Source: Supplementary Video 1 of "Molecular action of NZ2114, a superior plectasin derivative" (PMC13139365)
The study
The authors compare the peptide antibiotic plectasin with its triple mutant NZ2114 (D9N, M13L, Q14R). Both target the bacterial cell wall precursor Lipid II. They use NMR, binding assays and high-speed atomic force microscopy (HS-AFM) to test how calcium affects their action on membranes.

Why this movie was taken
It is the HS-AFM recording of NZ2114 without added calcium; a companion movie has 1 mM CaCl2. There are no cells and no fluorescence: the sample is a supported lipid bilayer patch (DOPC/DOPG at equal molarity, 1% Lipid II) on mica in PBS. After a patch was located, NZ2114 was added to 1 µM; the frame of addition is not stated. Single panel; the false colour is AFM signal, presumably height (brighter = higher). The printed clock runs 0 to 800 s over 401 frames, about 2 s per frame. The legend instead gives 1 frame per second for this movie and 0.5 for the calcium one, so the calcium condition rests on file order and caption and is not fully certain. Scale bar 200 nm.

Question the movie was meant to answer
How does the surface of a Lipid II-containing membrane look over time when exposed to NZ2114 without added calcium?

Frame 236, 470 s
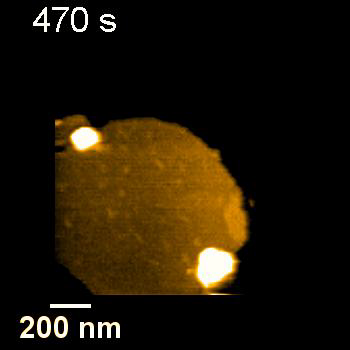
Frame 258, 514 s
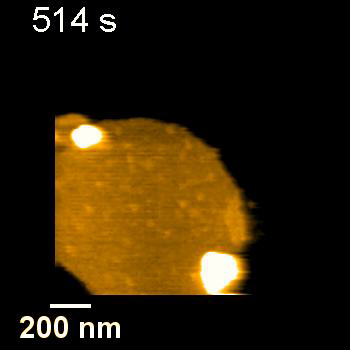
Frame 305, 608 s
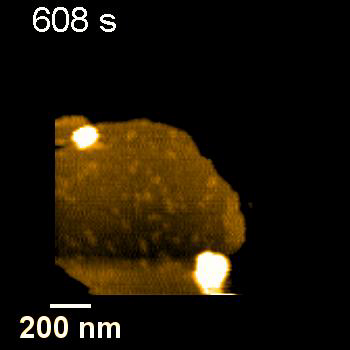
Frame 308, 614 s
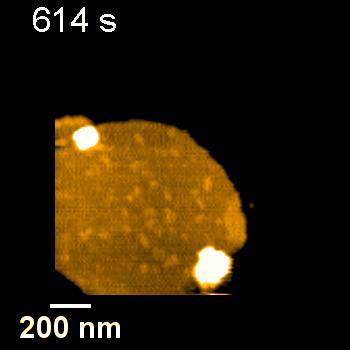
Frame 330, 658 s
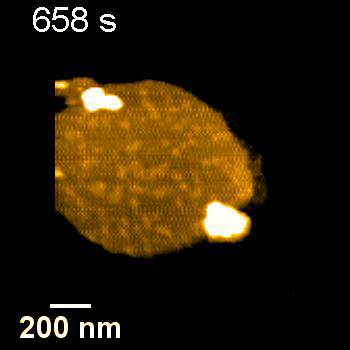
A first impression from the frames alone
Discrete clusters assemble throughout the bilayer and stop short of a continuous layer. Seen: the bilayer is featureless at 344-370 s. It carries scattered raised spots by 410-480 s, and many irregular or branched clusters with flat membrane between them by 754-800 s. They start in the interior, not as a sheet entering from the rim, and no clear pores form. Inference: NZ2114 and Lipid II probably nucleate at many sites and form assemblies of limited size. If the file is correctly assigned, this needs no added calcium. It is unclear what stops clusters that touch from fusing into the layer seen in the companion movie.

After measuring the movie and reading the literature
Antibiotic forms many small, shifting membrane clusters
In the one movie without added calcium, the antibiotic NZ2114 is followed by many small raised clusters across a membrane patch that rearrange within seconds and are still spreading at the end, as the authors already report in outline.

What cannot be tested comes first. The paper's files give no NZ2114 movie without Lipid II, without peptide or with a chelator, and none beyond 800 s without calcium. The cause of the clusters is therefore inferred, and the numbers below describe one patch.

NZ2114 and plectasin gather Lipid II into assemblies on the membrane. This movie asks what NZ2114 does when no calcium is added. The first reader saw clusters appear across the patch and thought they stop short of a layer.

The clusters are real. The patch is flat at 344-370 s although a raised rim domain is plainly resolved. Coverage then averages 3% at 370-450 s, 14% at 550-654 s and 31% at 730-800 s; number rises from 30 to about 100 per square micron and median diameter from 27 to 49 nm. Absolute values depend on threshold.

There is no advancing front: areas near the free edge and deep inside fill together, with a small early excess near the edge. So 'throughout' is right and 'start in the interior' is not. In the calcium movie a sheet enters from the edges and closes by 796 s.

Two parts change. First, no stop is seen: coverage still rises about 6 points per 100 s from 666 to 800 s at three thresholds, while object number falls, as joining would produce, though no merger was tracked. At 15 min, 2 of 2 published stills look finely granular over nearly the whole patch, not clustered. Second, the clusters rearrange. With drift removed, pattern correlation falls from 0.65 at 2 s to 0.30 at 16 s and 0.12 at 44 s, while the outline holds at 0.98. Some clusters remain recognisable for 16 s, and before about 480 s the signal is too weak to judge. A view or tip change at 658 s adds a step and weakens size comparison across it.

The likeliest cause is loosely held, mobile NZ2114-Lipid II oligomers. Supporting evidence is the authors' NMR and plectasin controls, not this movie. Lipid II shortage is an unlikely limit, since a nominally identical bilayer is fully covered with calcium.

The paper says this itself: 'highly dynamic, smaller oligomers' without calcium, with frames of this movie in Fig. 2E and a model in Fig. 2G, repeated in Supplementary Figs 7 and 8. The nearest other paper, on plectasin (PMC11222147), reports the calcium effect for the parent peptide. What is left is modest: growth and rearrangement numbers, and the absence of an edge front in one movie.

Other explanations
1. NZ2114 binding anionic DOPG without Lipid II: about 12%. For: cationic peptide, anionic lipid, no NZ2114 control without Lipid II found. Against: plectasin control, NMR of the Lipid II-bound state.
2. Tip, feedback or debris artefact making the spots: about 3%; but about 50% that part of the step at 658 s is one. Against for the spots: the rim domain was resolved on the flat patch, the rise precedes 658 s by some 280 s, no ghost peak, and another patch shows the same.
3. Exhausted Lipid II as the main limit (compatible with the main reading): about 10%. Against: nominally the same 1% bilayer is fully covered with calcium, and coverage still rises.
4. An intermediate on the way to a loose, near-continuous layer (also compatible): about 45%. For: no plateau and the granular 15 min stills, 2 of 2. Against: separate clusters remain at 800 s; those stills are low-resolution, other patches.

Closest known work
PMC13139365 (source, opened): same movie and conclusion. Left over: numbers for growth and rearrangement, and the absence of an edge front.
PMC11222147 (opened; nearest other paper): plectasin on the same lipids. Same: dynamic loose assembly without calcium, dense carpet with it. Differs: plectasin reaches full coverage without calcium, and on DOPC it grows inward from the membrane edge.
PMC9365693 (opened): teixobactin with Lipid II forms fibrils that become sheets; same method, different shape.
PMC7725780 (search result only): daptomycin oligomers and half pores by HS-AFM.

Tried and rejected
Duplicate frames: none. Entry from the rim: no gradient that advances inward. Double tip as the source of branched shapes: no ghost peak; a milder tip change at 658 s not excluded. Plateau: rejected at three thresholds with a block bootstrap. Drift as the cause of lost pattern memory: rejected, static outline stays 0.97-0.98 after registration. Full exchange of clusters within seconds: too strong, some persist about 16 s. 'They do join': softened to number falling while coverage rises; mergers not tracked. Absolute coverage: depends on threshold and tip width (0.386 versus 0.266 at the end). Height in nm: not recoverable. Clovibactin and nisin searches gave nothing closer.

